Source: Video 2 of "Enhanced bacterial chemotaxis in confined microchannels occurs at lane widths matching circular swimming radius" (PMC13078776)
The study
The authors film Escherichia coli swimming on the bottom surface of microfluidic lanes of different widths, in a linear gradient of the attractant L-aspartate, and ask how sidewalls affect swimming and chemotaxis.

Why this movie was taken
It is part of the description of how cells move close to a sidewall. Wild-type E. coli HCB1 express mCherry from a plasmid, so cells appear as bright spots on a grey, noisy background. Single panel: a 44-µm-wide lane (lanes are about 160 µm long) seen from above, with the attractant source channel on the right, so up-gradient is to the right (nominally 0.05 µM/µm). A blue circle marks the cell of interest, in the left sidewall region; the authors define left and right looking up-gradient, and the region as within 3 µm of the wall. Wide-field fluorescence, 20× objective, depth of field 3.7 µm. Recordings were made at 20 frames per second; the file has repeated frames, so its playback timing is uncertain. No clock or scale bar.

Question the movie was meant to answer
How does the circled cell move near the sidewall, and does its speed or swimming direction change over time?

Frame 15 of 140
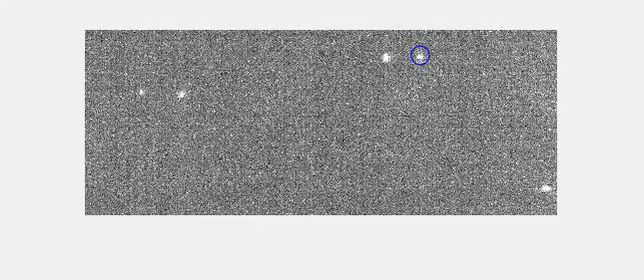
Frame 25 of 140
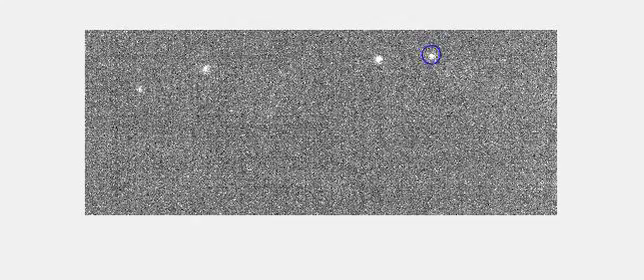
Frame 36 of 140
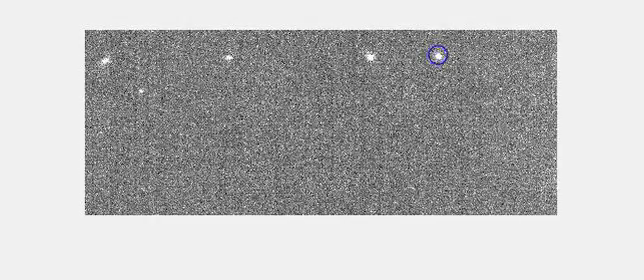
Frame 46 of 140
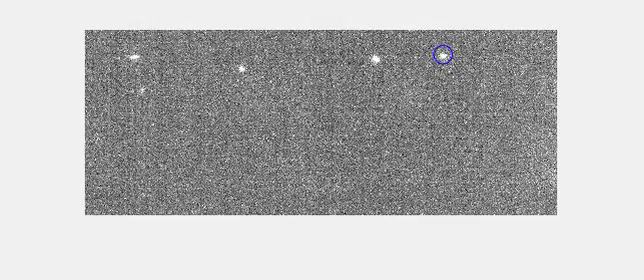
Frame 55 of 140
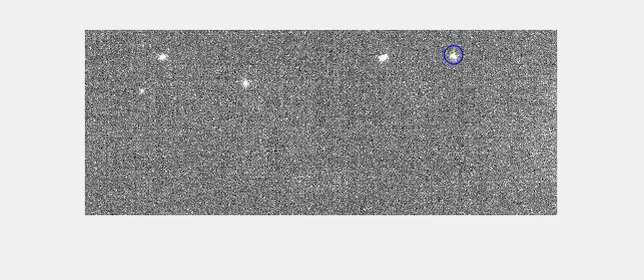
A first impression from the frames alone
A second left-wall cell reverses twice, so it shuttles back and forth along the wall. Seen: this cell is nearly still at first, moves down-gradient to about frame 36-40, moves up-gradient until about 71-75, then travels down-gradient to the end. Its spot changes shape and tilts around the quiet periods, but it stays close to the wall. The summary stresses the circled cell's single reversal and never counts these two. Inference: with the circled cell, three reversals occur on one wall in one short movie, all in slow cells, while the fast wall cell never reverses. Slow wall cells may do a one-dimensional back-and-forth walk that keeps them at the wall without net chemotactic progress.

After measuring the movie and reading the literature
Slow wall-hugging bacteria shuttle; fast ones do not
In one recording, a slow bacterium beside a channel wall turned back on itself 10 to 13 times in 55 seconds, and turn-backs appeared in 11 of 20 slow wall tracks but in none of 29 faster ones.

Three tests come first because they are missing: flagella cannot be seen, there is no movie without a gradient, and the mid-lane comparison failed. My first mid-lane detector found only 4 of 13 known reversals; the improved one finds 12 of 13 but has just 37 s of slow mid-lane track. Whether reversing is special to walls, and what causes it, is therefore untested.

The observation itself is confirmed. The second left-wall cell hardly moves until about frame 15, goes 5 um down-gradient, turns at frame 38, goes 7 um up-gradient, turns at frame 74, and travels about 20 um down-gradient to the end. Noise is 0.57 px and neither turn is at a crossing.

Video 2 is a cut-out of Video 1, so the cell can be followed for 55 s, but there is no independent replicate. It makes 10-13 reversals; two of them fall at overlaps with other cells. It is neither tethered nor Brownian, and its velocity passes through zero in about 0.75 s.

The reader guessed that reversing belongs to slow wall cells. Here reversals occur in 11 of 20 slow wall fragments (19 in 108 s) and 0 of 29 faster ones (137 s). These are fragments, not cells: the 11 come from at least 4 cells, and one cell gives 7 of the 19. The 8 um/s cut was chosen after the fact, and turning itself lowers median speed. With 90th-percentile speed the split holds at cuts of 10-14 um/s (1 or none of the faster fragments), weakens at 8 (4 of 37) and vanishes at 6. Reversing legs reach 9-11.5 um/s, so 'slow' means well below the paper's 22.6 um/s mean.

Slow fragments are rounder and less aligned with the wall (49% against 91% of frames within 20 degrees, n=10 and 9), though blur, saturation and roundness could produce part of this. One circled cell arrives fast, slows and reverses. A poorly aligned wall state is my inference; pole-to-pole bundle swapping is the main rival. 'No net chemotactic progress' fails: this cell nets 31 um up-gradient, and its legs are too few to test bias.

The paper notes large sidewall tumble angles, with a weak tail in Fig 2E and Video 2 as the example, and dwell times near 2 s; Figs 3-5 add no reversals. The nearest opened paper, PMC7326100, has reversals of the same strain background in crowds. New here are unblocked, isolated cells shuttling at one sidewall.

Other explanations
1. Bundle swapping to the other pole with the body keeping its axis, as in swarms, agarose and mucus: about 30%. For: smooth 0.75 s turn, close to 0.6 s bundle reorganisation in mucus (PMC6609767). Against: described for blocked cells; these move freely along the wall. Not separable here from the main reading.
2. Ordinary tumbles projected by the wall onto two directions: about 15%. For: 0.18-0.24 per s is of tumble order, and the paper treats the circled cell's turn as a tumble. Against: 0 of 29 faster wall fragments reverse.
3. Few-flagella, damaged or dividing cells: about 5% as a full account; not tested.
4. Tethered about an anchor: excluded for the long-path cell, which ranges over about 75 um.
5. Flow or drift: excluded; neighbours move oppositely at the same time.
6. Identity swap: unlikely for the two Video 2 turns (frames 38 and 74; crossing near 118); possible for kept frames 348 and 511.
7. Speed split created by the measure, since turning lowers median speed: partly real, but the split survives with 90th-percentile speed cut at 10-14 um/s.

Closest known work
Nearest: PMC7326100 (opened), same strain background (HCB1 = AW405), reversals at about 0.4 per s in swarms, also in a quasi-2D layer, with or without motor switching. Same: repeated reversal at a similar rate. Differs: crowding by neighbours, no sidewall, no speed split in the passages read.
PMC7522084 (opened): W3110 E. coli stuck in agarose escape by 180-degree reversals without turning the body.
PMC6609767 (opened): E. coli and B. subtilis bounce back in thin mucus; bundle reforms in about 0.6 s.
PMC8092623 (opened): E. coli U-turn fractions and bimodal speeds near walls of 6-um channels; no reversal rate by speed in the passages read.
PMC12442700 (opened): surface residence against tumble bias; passages found say nothing of sidewall reversals.
PMC7214458 (abstract only): one-dimensional swimming in narrow channels.
Cisneros 2006 and Turner 2010 are cited there, not opened.
Left as new: isolated, unblocked cells at one sidewall that reverse repeatedly for tens of seconds, and the split by speed in this one recording.

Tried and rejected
Unique frames as 20 fps: rejected by registration. Video 1 as a replicate: rejected, same recording. Spot width across the wall as proof of tilt: rejected, follows brightness. Mid-lane absence of reversals: withdrawn, because the detector found only 4 of 13 known reversals and the improved one has too little slow mid-lane track; a simple one-axis turn count there gave 6 turns in 14 slow tracks, but it also counts circling. Chemotactic bias in leg length: too few legs. Linking failure hiding fast reversals: no fast-to-fast opposite pair among broken tracks, though one 4.9-to-15 um/s opposite pair remains at kept frames 264-267, near other crossing cells.

